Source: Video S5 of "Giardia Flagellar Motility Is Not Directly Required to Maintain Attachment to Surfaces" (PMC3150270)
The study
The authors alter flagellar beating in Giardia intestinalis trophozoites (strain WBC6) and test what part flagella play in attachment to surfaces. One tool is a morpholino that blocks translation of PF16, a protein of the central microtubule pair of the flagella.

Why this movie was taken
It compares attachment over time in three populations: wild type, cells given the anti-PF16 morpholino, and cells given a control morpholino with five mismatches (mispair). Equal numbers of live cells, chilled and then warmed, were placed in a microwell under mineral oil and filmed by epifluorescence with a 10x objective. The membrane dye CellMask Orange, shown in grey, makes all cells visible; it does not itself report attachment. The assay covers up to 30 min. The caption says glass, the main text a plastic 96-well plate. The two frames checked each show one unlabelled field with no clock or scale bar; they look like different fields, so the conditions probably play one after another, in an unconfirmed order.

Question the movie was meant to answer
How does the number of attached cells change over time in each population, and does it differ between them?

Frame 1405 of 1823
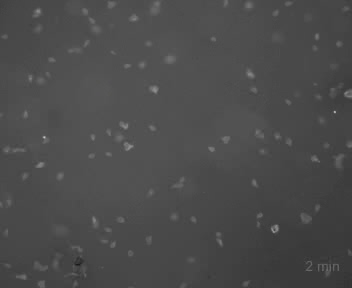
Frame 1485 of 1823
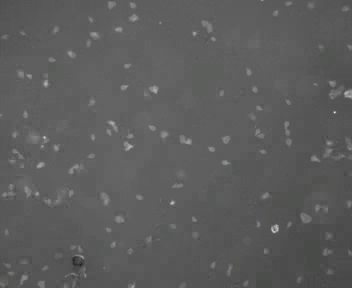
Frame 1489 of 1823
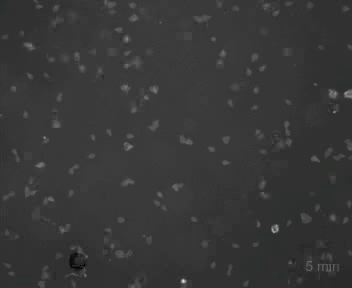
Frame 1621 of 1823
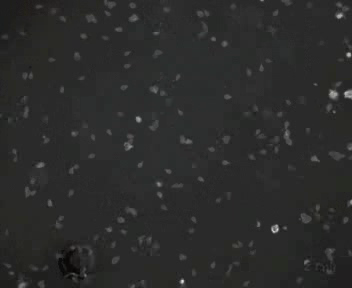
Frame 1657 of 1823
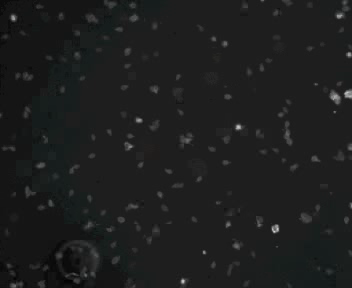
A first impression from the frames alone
Persistent multi-lobed bodies in the knockdown could be cells that have not finished dividing. Frames: the trefoil is present from 2 min, and the two-lobed and V-shaped bodies from about 3 min. In the close-ups all three keep nearly the same place and outline through 30 min, although Note 20 judged one three-lobed cluster to have changed form. Independently landed neighbours would not be expected to stay so tightly joined while other groups rearrange. Established knowledge: dividing Giardia form heart-shaped and two-lobed cells, and flagellar motility is thought to help daughters pull apart. Inference: loss of PF16 could leave unseparated daughters, lowering the number of free attaching units and making poorer swimmers. Part of the attachment deficit would then be indirect. Touching cells or clumps remain plausible at 10x.

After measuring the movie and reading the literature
Lobed Giardia bodies: no excess after flagella knockdown
Lobed shapes in the flagella-impaired Giardia field really do persist, but at least 15 of 35 were single-cell-sized earlier, and no excess over control cells was detected, so the movie does not show that cells are stuck in division.

Giardia daughters finish dividing by swimming apart, so it is sensible to ask whether lobed bodies in the PF16-knockdown field are daughters that never separated. The decisive test, disc and DNA staining, cannot be run on this movie, and neither can any test of whether doublets cause the attachment deficit.

The persistence is real. All three named bodies hold their place, with patch correlation at least 0.91 to 20 min and 0.76-0.83 at 30 min. Their histories differ. The V is one compact body at 3 min; a small body lies beside it at frames 1481-1485, and the arm is joined by frame 1489. The trefoil's neighbour touches it, parts and returns, while the trefoil itself is present from the start of its field. The two-lobed body keeps one form, and its landing is hidden by a splice.

Tracing back all 35 lobed bodies at 20 min, 15 had only single-cell-sized objects there earlier, 9 were large when first seen (the V among them), and 11 were large from 2 min. Assembly from neighbours is therefore common, but it is not shown for 20 of 35. In the mispair control 29 of 60 were also large on first sight, so this is not special to the knockdown.

No excess was detected. Knockdown close pairs are 0.53-1.17 of random placement. Multi-peak bodies are 9 of 86 against 9 of 98 in the mispair at similar density (p=0.81). Other pairings lean towards the knockdown without significance (13 of 94 against 11 of 136, p=0.19; 16 of 103 against 9 of 98, p=0.20), and one leans the other way (8 of 135 against 24 of 154 large non-convex bodies, p=0.014). Ten synthetic doublets would have been visible; a few per cent would not. These are single fields per population.

One measurement favours the first reader: by patch correlation, knockdown groups persist in 13 of 23 cases, against 15 of 61 singles and 2 of 21 mispair groups. Peak positions do not agree, 45% of paired and 62% of isolated cells being kept from 5 to 30 min. I infer effects of object size, density and reduced skimming, untested.

The source paper already reports joined daughters 48 h after knockdown and says that time point was left out of attachment assays. All its figures were viewed and none shows them in this assay.

Conclusion: persistent lobed bodies, yes; evidence in this movie for undivided daughters, or for an indirect attachment deficit, no. A minority of true doublets remains possible.

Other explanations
1. Unseparated daughters. Not shown, not excluded. For: PF16 loss delays cytokinesis at 48 h; 11 of 35 bodies were large from 2 min on; knockdown groups persist by patch correlation. Against: no detected excess over control, the V's arm arrives later, a trefoil has too many lobes for a pair, and the 48 h point was left out of attachment assays. About 20-25% for the two-lobed body, about 10% for the trefoil. That it explains a measurable part of the deficit: about 5%, untested.
2. Clumps landing as units after pelleting. Plausible for the trefoil (one brighter lobe, dark centre, present at 2 min), about 25%. The one control clip with an early pair excess is mispair 2 min, 34 pairs vs 21.8+-4.3 expected, consistent with clumps but a single field.
3. Damaged, swollen or simply large cells in flat view. Possible for many bodies of 1.6-2x area; no viability stain.
4. Compression or repeated frames. Rejected for persistence: bodies recur across separate clips and no consecutive kept frames are duplicates. It does limit outlines.

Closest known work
Nearest, opened: PMC3150270 (source). Same organism and PF16 morpholino, joined daughters reported at 48 h. Differs: not identified in Video S5, and 48 h excluded from attachment assays. Left as new: only the untested idea that some doublets at assay time lower the attached count.
PMC6562232 (passages opened): cites Hardin et al. 2017 for a role of flagella in Giardia cytokinesis through PF16 knockdown; itself reports cytokinesis failure after gamma-tubulin complex knockdown. No doublet-attachment link in passages read.
PMC9089883 (passages opened): daughters detach and swim apart for abscission; in a portion of cells a bridge persists for tens of minutes. Same: long-lived joined daughters; differs: not PF16.
PMC8011197 (passages opened): polo-like kinase, cytokinesis and flagella.
PMC5530688 (Hardin 2017): not in the open collection, so not read.

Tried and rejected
My first draft said most lobed bodies were seen or known to be touching neighbours (85%) and called the finding not real; the back-trace showed assembly in only 15 of 35, so both were narrowed. Global-threshold segmentation under-segmented wild type and was replaced. The knockdown 30 min pair ratio of 0.53 is not read as repulsion, since the long-clip median smears movers. Patch correlation is kept as counter-evidence. Wild type at 30 min is too dense and compressed for reliable body counts.

